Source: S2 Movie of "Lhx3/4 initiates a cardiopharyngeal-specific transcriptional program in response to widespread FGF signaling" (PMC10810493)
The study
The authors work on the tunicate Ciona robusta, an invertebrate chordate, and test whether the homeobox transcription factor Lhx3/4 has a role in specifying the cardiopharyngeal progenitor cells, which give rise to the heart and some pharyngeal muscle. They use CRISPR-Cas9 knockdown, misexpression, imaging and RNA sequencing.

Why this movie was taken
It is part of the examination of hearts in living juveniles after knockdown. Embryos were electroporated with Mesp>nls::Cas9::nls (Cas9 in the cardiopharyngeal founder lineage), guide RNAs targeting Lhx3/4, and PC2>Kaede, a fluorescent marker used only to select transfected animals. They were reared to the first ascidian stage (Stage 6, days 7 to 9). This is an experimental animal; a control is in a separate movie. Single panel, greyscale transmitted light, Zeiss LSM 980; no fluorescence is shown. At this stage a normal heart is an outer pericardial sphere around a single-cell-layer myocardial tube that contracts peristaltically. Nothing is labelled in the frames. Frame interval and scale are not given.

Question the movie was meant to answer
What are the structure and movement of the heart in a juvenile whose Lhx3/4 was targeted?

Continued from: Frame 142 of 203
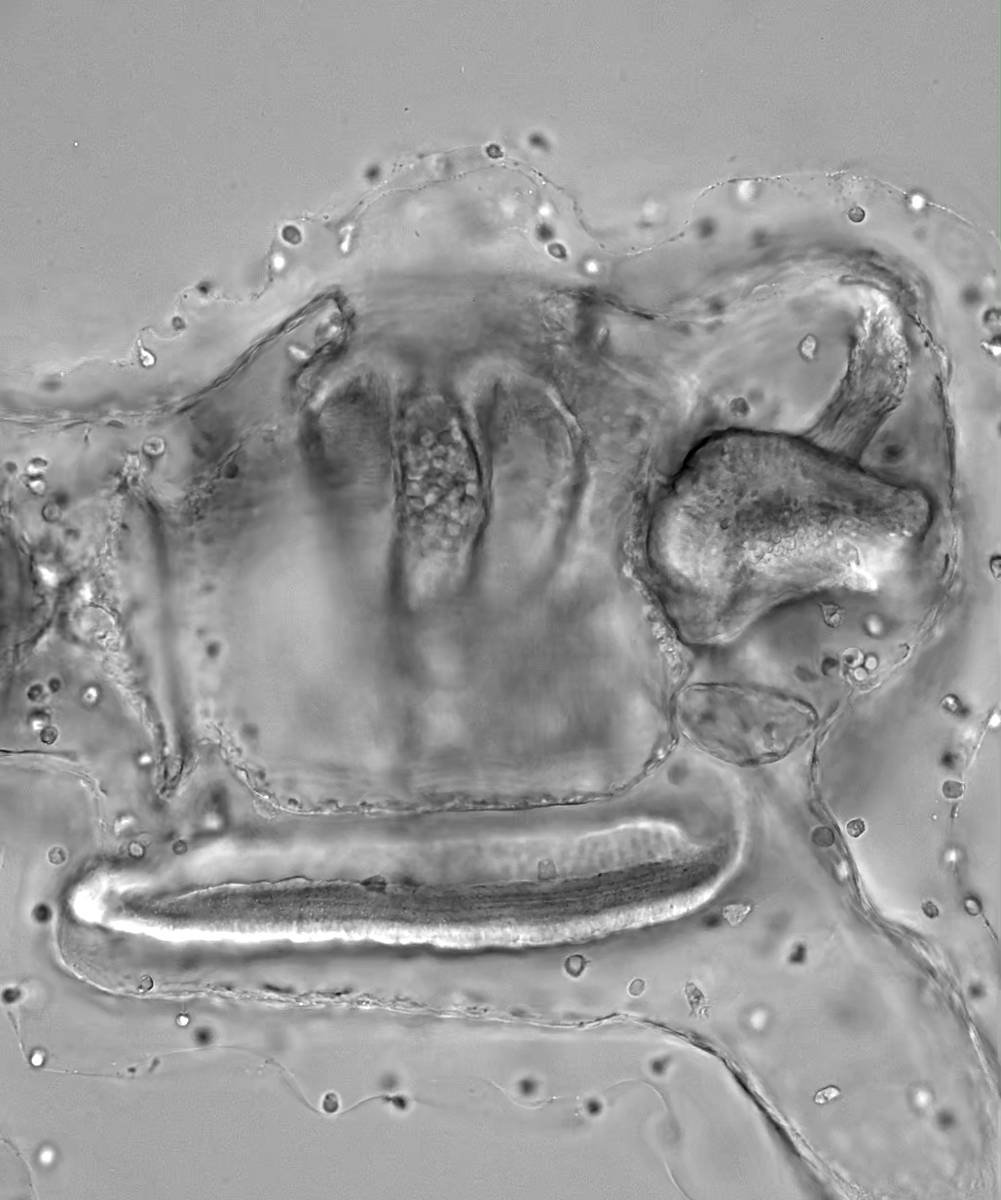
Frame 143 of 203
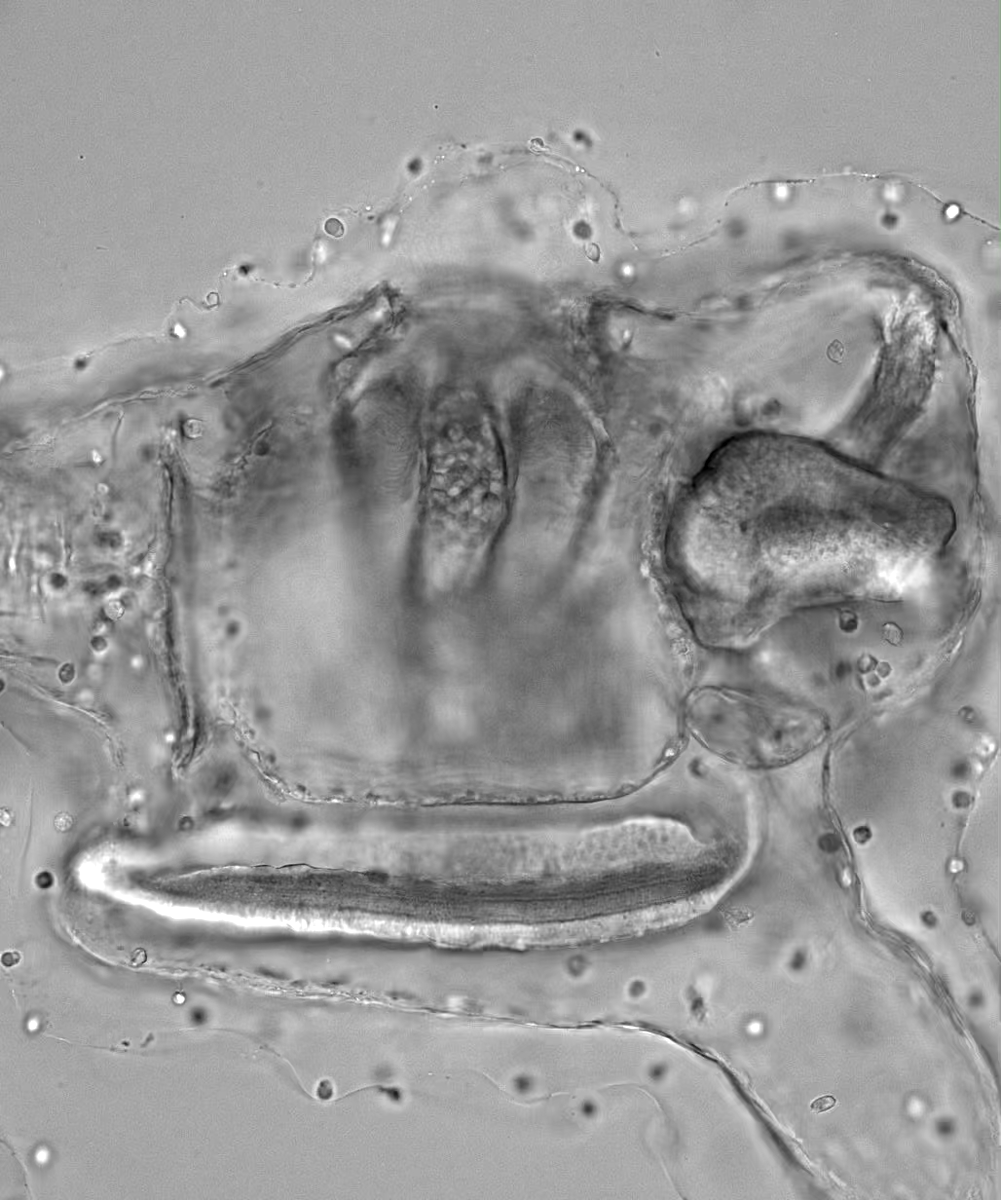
The oral siphon contracts again within this single step. The walls of its base draw together to about three quarters of their resting separation, the dark, folded tissue is replaced by crossing bands, probably circular muscle brought into view, and the slanted anterior pharyngeal edge pulls straight. The body turns with it by a few degrees: the dorsal side swings posteriorly and the anterior endostyle rises, in the same sense as the earlier withdrawal but less far. So the juvenile repeats its withdrawal soon after recovering, again fast on the way in; the trigger is not visible.

Blood cells at the siphon base take a new arrangement, probably displaced by the squeeze. Texture in both gill slits changes, but the whole pharynx also shifts in focus, so this step says nothing reliable about their cilia.

The presumed pericardium tilts along at about the same size. A curved strand stands out inside, as in the earlier jolt, so a changed optical plane is likelier than a beat. The blood-cell cluster ventral to the stomach travels with the gut, partly blurred, and nothing here indicates pumping.

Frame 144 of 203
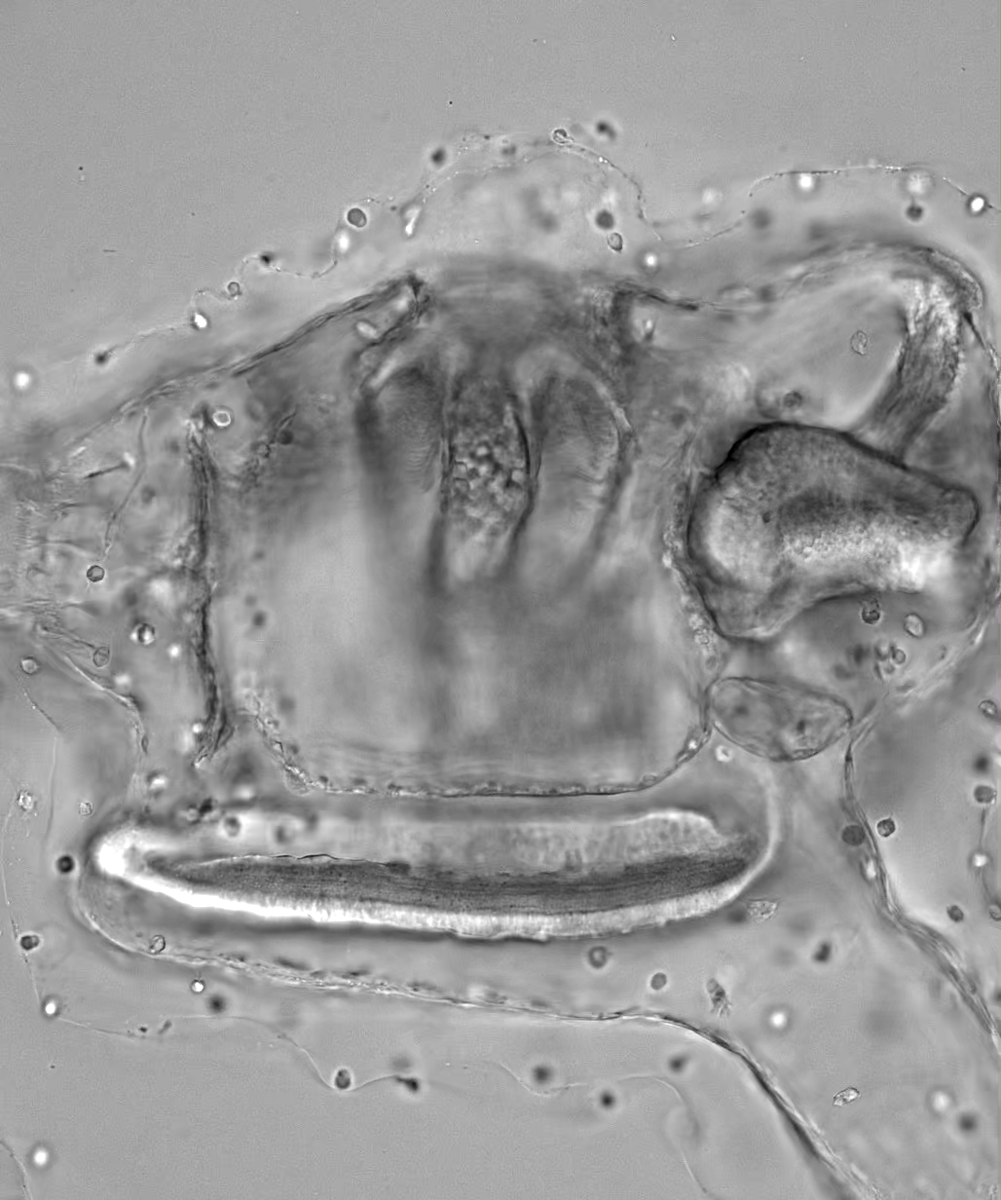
The oral siphon tightens further, to about 70 per cent of its resting width at the base. Once the shift of the whole animal is allowed for, its dorsal and ventral walls converge, as expected if circular muscle continues to shorten. The bands seen a step earlier give way to coarser, puckered texture and a few thin strands, as the bunched tissue presses into view, though part of that could be refocusing. The rest of the body moves as one, without further turning, so the squeeze is now confined to the siphon region.

Blood cells in the space between siphon and anterior pharyngeal wall scatter into a new arrangement, and more cells appear just dorsal to the anterior endostyle. The squeeze probably pushes fluid there, with no need for a heartbeat.

Farther back, the presumed pericardium rides along with stomach and endostyle at unchanged size. Its contents look more like patches and less like the curved strand, with no constriction or tube. The two clearest blood cells ventral to the stomach keep their spacing, while the small cells beside them blur and shift slightly, giving no sign of bulk flow.

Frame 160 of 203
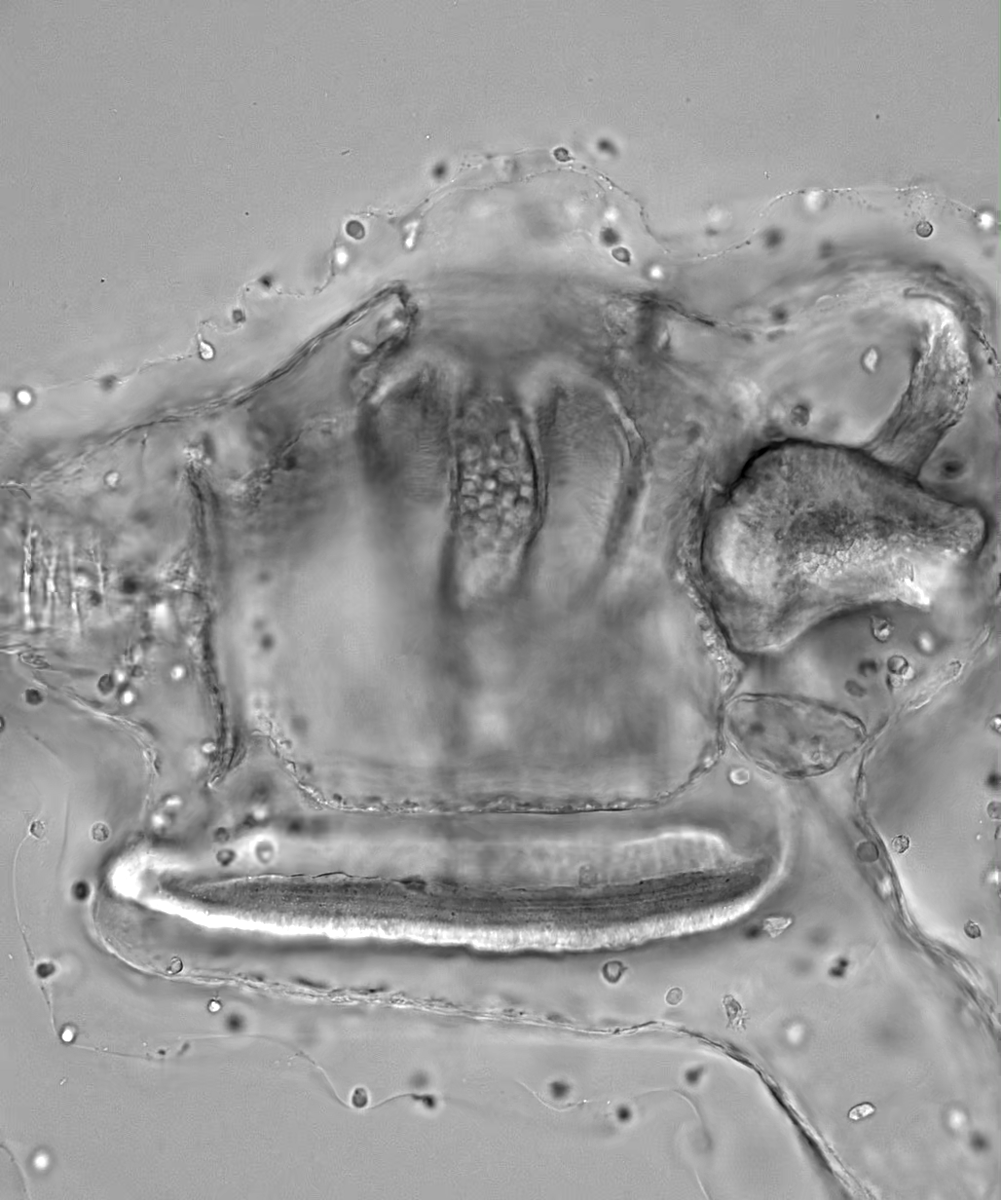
The oral siphon stays contracted, its base held at about 70 per cent of the resting width, while small squeezes and releases move blood to and fro around it. Parallel bands crossing its base, most likely circular muscle fibres, appear around frames 153 to 155, fade abruptly at 156 with a small nod of the body, and return by 160. When the bands show, blood cells crowd the siphon base; when they are absent, more cells lie along the dorsal edge of the anterior endostyle. This pairing suggests that siphon shape changes shuttle fluid between the two spaces, although the cells cannot all be traced individually.

The presumed pericardium, by contrast, keeps its size and closed oval rim while tilting with the gut. Its strands shift only as its view changes, with no travelling constriction or resolved tube. Blood cells ventral to the stomach do rearrange now: one of the two landmark cells no longer holds its spacing, so fluid there is not completely still. Body tilt or siphon-driven pressure could cause this and fits its timing, but weak pumping is not excluded.

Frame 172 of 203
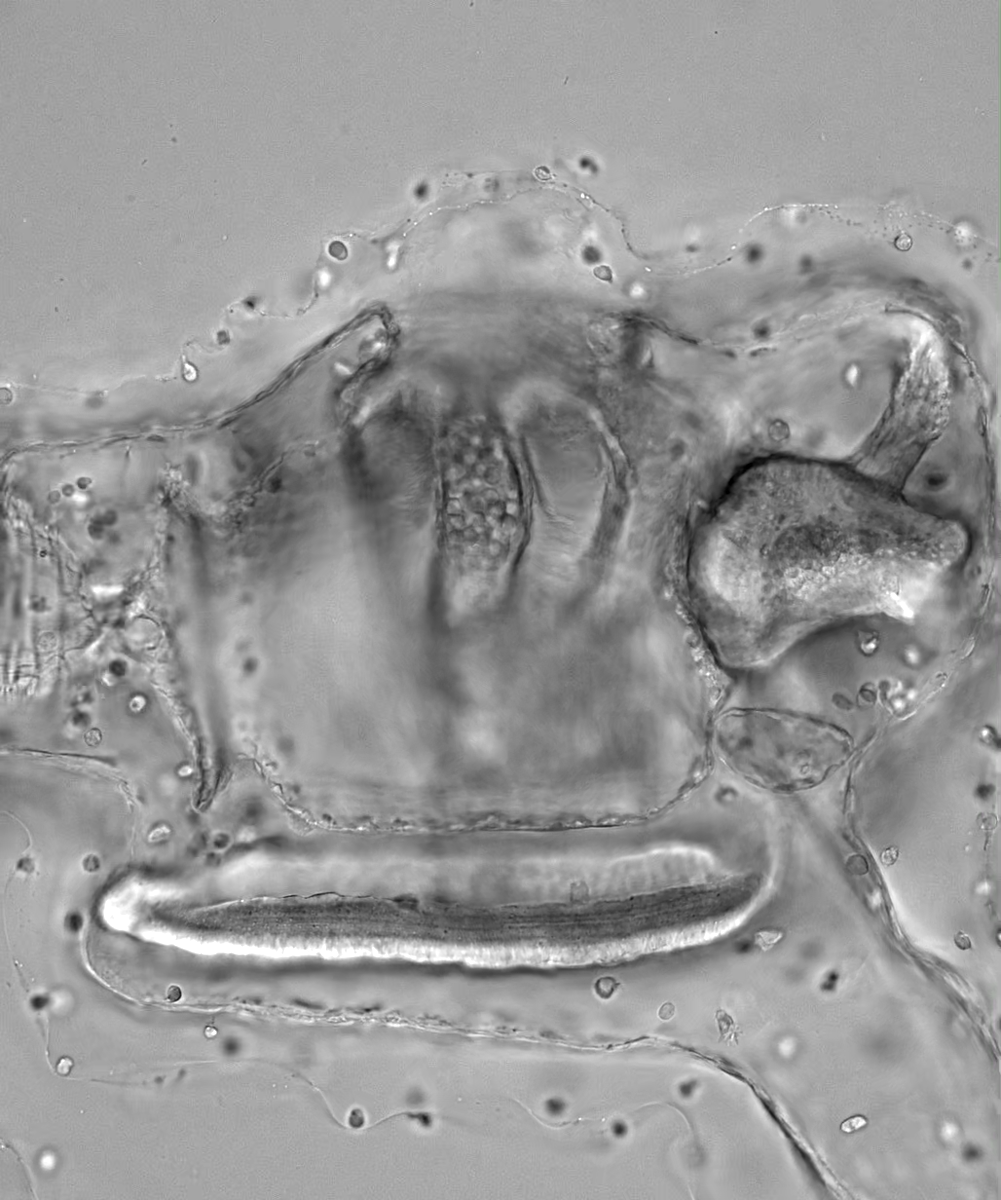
The oral siphon relaxes: its dorsal and ventral walls move apart, from about 70 to over 90 per cent of the resting width, and the banded fibres crossing its base span a greater width. The first two frames give the fastest widening, and the walls then keep drifting apart to the end while the anterior pharyngeal edge slants more, as circular muscle lengthening slowly would produce. Blood cells settle into a new pattern around the siphon base and fewer lie along the dorsal edge of the anterior endostyle, which fits siphon-driven shuttling of fluid.

As the siphon begins to open, the posterior gill slit clears within about a frame and fine curved lines lie across it, so its cilia have probably been arrested again. The anterior slit keeps beating. By the end the lines begin to stir, as if the beat were returning.

The presumed pericardium keeps its size and closed rim. Its inner strands keep their layout, with no travelling constriction or resolved myocardial tube. Ventral to the stomach, the upper landmark cell holds its place while cells below it regroup toward the body wall. This local movement could come from siphon pressure or crawling, but it is not sustained heart-driven flow.

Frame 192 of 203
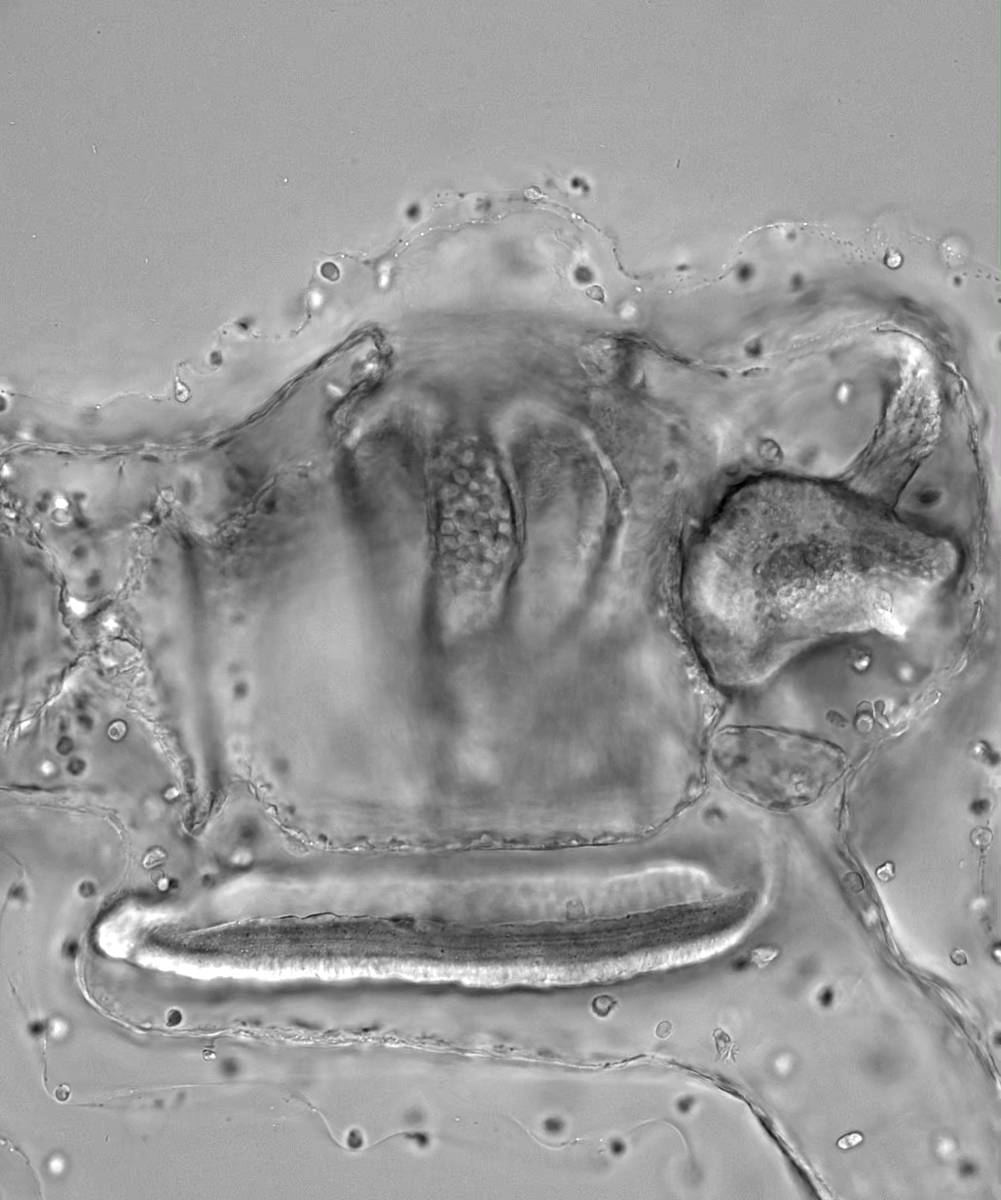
The oral siphon finishes relaxing and comes to rest. The walls of its base spread the last few per cent to their resting separation, the anterior pharyngeal edge slants further, and the circular-muscle bands are replaced by smooth, dark, folded tissue with brighter gathered cells, the appearance it had before the two withdrawals. Most of this is done in the first part of the interval and then holds. At the dorsal edge of the anterior endostyle, small blood cells change places beside a larger, irregular cell that stays put, so fluid still moves locally.

The posterior gill slit's curved lines sweep about at first, then give way to haze, so its cilia probably regain their beat after the pause; the anterior slit has beaten throughout.

The presumed pericardium keeps its size and closed rim. Its inner patches keep their arrangement, without a travelling constriction or resolved myocardial tube. Ventral to the stomach, the upper landmark cell holds its place while smaller cells shift slightly below it. Siphon pressure or crawling could explain that; sustained pumping is still not evident.

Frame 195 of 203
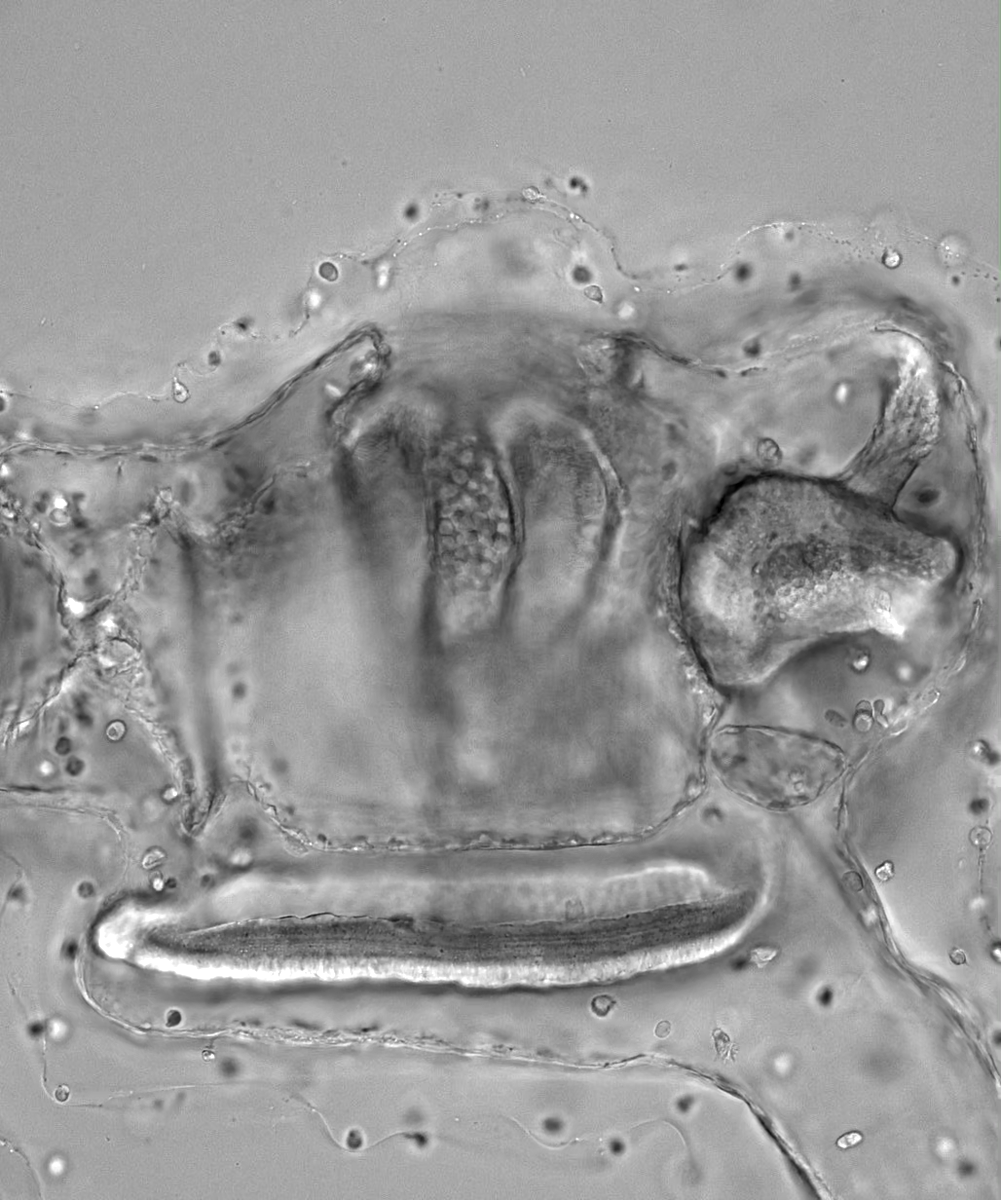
The cilia of the posterior gill slit are most probably beating steadily again, so the pharynx keeps working while the heart sac stays quiet. Along the slit's rim a fine, comb-like texture takes a new pattern in every frame, with short, evenly spaced bars clearest on the posterior side. The rounded cells of the neighbouring pharyngeal wall stay about equally sharp, which makes refocusing a poor explanation. In other ascidians these cilia beat in metachronal waves, each slightly behind its neighbour, and such waves could produce the bars; the sampling is too coarse to give a direction or rate.

The rest of the juvenile only drifts by a tiny amount, and the siphon base holds its shape. The presumed pericardium keeps its closed rim and nearly the same inner patches, with no constriction or resolved myocardial tube. The small blood cells ventral to the stomach keep their grouping, so nothing shows pumped flow, though so short an interval could fall between beats.

